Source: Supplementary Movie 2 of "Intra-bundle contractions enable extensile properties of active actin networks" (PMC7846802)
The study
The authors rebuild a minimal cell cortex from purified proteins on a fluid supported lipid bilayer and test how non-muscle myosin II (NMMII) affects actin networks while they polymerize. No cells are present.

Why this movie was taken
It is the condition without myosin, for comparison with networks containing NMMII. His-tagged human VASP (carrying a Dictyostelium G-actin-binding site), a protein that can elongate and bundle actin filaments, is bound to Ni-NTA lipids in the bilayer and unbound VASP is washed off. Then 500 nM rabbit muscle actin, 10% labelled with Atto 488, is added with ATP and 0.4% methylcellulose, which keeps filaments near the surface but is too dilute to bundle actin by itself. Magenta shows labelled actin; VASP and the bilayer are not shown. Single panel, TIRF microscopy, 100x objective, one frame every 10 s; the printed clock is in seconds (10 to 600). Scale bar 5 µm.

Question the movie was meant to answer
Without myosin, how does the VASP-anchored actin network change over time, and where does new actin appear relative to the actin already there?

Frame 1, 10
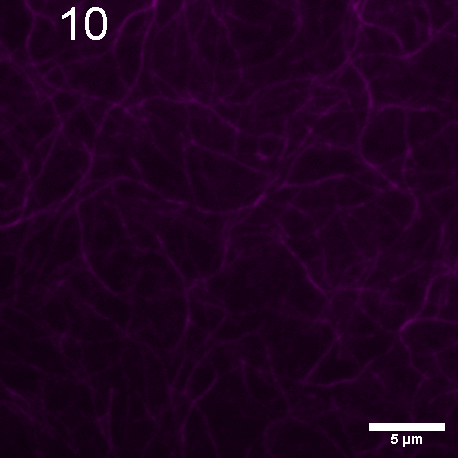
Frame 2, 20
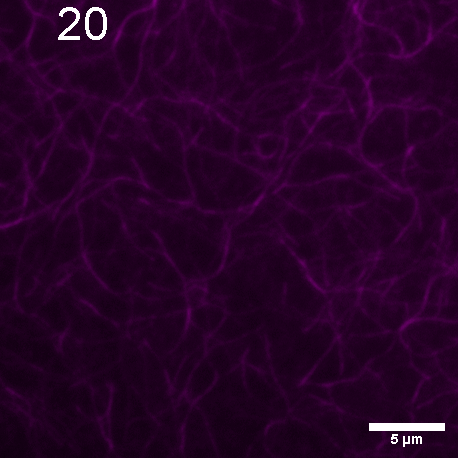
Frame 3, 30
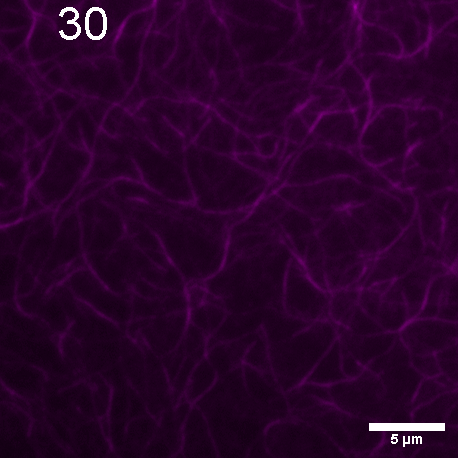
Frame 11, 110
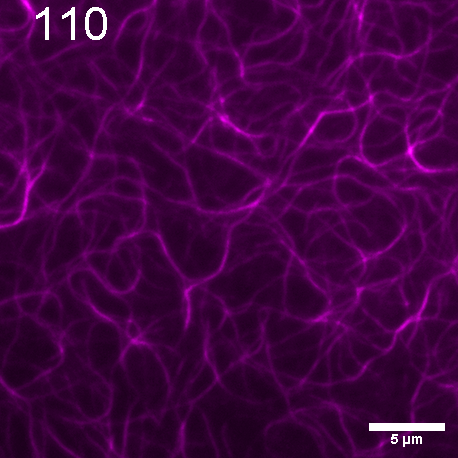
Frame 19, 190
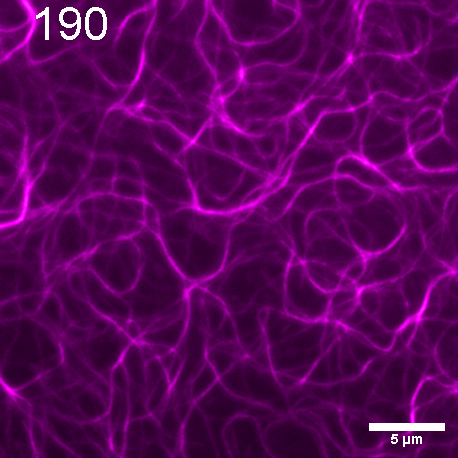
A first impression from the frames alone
A bright front, not a faint single tip, travels steadily along an older thin bundle. Frames: a thick, bright end leaves the Y-junction and moves down a leg that was already faintly labelled, at the roughly 60 nm/s measured in the notes, about five times the bare barbed-end rate. It looks brighter than the strand ahead of it, so several filaments probably end close together and advance as a group. Known: clustered VASP can elongate barbed ends processively and hold filaments together. Inference: a mobile VASP patch may keep a set of barbed ends in step while using the old bundle as a rail. A zipping fork moving at the same pace is the main alternative.

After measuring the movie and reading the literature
A few actin tips growing together down bundle
In one place in one myosin-free movie, a bright end moves about 3 µm down an older thin actin bundle at roughly 60 nm per second; it is most likely two or three growing filament tips briefly running close together, a form of the growth along old bundles that the paper already describes.

What is missing comes first. VASP was not imaged, no second actin colour was added to this leg, and the brightness of one filament is not independently calibrated. The cause of the grouping is therefore untested, and this is one front in one movie.

A purified actin network grows on a bilayer carrying VASP, without myosin. The first reader saw a bright end run down the lower leg of a Y-junction along an older faint bundle. That is real. In frames 8-14 the edge travels about 3 µm to the crossing strand at 56 or 65 nm/s, by two methods. The leg ahead changes little until the edge arrives, and repeats or saturation do not explain it.

Is it more than one filament? Subtracting successive frames turns a growing end into a short rod. Of 1,145 rods, the brightness step has one peak near 95, the same on bare surface and on moderate strands, 125 on the densest. The front's step reaches two such units in 2 of 5 frames and three in 1 of 5; the others give 1.4-1.6. The whole passage adds two to three units. Two parallel rods are seen by eye in two difference images. Two or three filaments is the best reading.

Does something hold them in step? Not shown. The speed lies within the spread of other tips (55-86 nm/s), at the low end by one method. The tips arrive nearly together at 28-36 px and over about three frames at 44 px, but edge widths are too noisy to prove that they part. Chance company is expected fairly often, 0.13-0.15 other tips within 5 px. Yet that figure rests on an arbitrary skeleton, and my rod filter drops this front in two frames, so extra grouping is not excluded.

Zipping is unlikely: no loss is seen beside the leg, where a lateral jump elsewhere is visible, although side strands appear from frame 11. Sliding is unlikely: the leg behind dims by about 10-12%, roughly 15% of the gain; a local height change may account for that.

The paper already states that filaments grow along earlier bundles, filament by filament, and shows it by frame subtraction, flow alignment and a late second colour. Capping protein lies fairly evenly along bundles. The nearest other paper opened, PMC4543927, puts VASP on growing ends but in solution. What is left as new is a filament count for one front and a tip speed. The front was not sought in other movies; rod counts there are not specific to growth.

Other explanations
1. A mobile VASP patch holds the ends in step, about 15%. For: multi-quantum step, two parallel rods that merge, sharp edge in frames 10-11 (fit widths 1.0 and 1.5 px). Against: arrival spreads beyond about 40 px; no unusual speed; capping protein marks ends fairly evenly along bundles in Supp. Fig. 6a, although at 10 min and not at fronts. Untested: VASP at the front.
2. Zipping of a side strand onto the leg, about 10%. For: lateral jumps occur elsewhere (red-blue pair near x=237, y=325 in 8-7, so the test can see one), and side strands do appear to the left of the leg from frames 11-14. Against: no matching loss beside the leg in frames 8-13; flank signal rises. A strand outside the TIRF field would be invisible.
3. Sliding of old actin, about 5%. For: the leg behind the front dims: 554 -> 491 (4-12 px, frames 10-13), 470 -> 412 (16-24 px, frames 11-12), 487 -> 435 (24-32 px, frames 11-13). Against: this loss is roughly 15% of the gain by my arithmetic, and no myosin is present.
4. Height or focus change, about 5%. It could explain the dimming behind the front; a whole-field change is excluded by smooth brightening, a local one is not.

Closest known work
PMC7846802 (source; opened): same movie, same elongation along old bundles. Left as new: only the count for one front (one to three quanta per frame) and tip speed (median 69 nm/s, 70 tracks).
PMC4543927 (Hansen and Mullins 2015; opened, passages), nearest other paper: calls human VASP weakly processive, sees VASP tetramers on growing barbed ends, and bundling of growing filaments when Lpd is added. Differs: soluble proteins, different VASP construct; no multi-tip front along a bundle in the passages read.
PMC12621849 (polymerases clustered on membranes; not opened, abstract only): membrane clustering speeds assembly. PMC5753033 (clustered WASP-family polymerases; abstract only): same principle. PMC10917064 (VASP ubiquitylation; abstract only).
Leads from memory, not found by my searches: Breitsprecher 2008 and 2011, Winkelman 2014, Harker 2019.

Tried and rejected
Step-time fits above 14 px below the junction were unusable because several arrivals overlap, so where the tips come from is unknown. The strong spots on the left arm in frames 6-9 move away from the junction and do not feed this leg. Edge widths: 1.0 and 1.5 px in frames 10-11, 4.3 +/- 2.4 in frame 12, 1.2 +/- 3.5 in frame 13, so they do not prove dispersal. Links between rods were limited to 3-20 px per frame (13-132 nm/s), which truncates the speed range; some of the 70 tracks share rods and are not independent. My first statement that multi-tip events are no commoner than chance is withdrawn: the filter undercounts them.

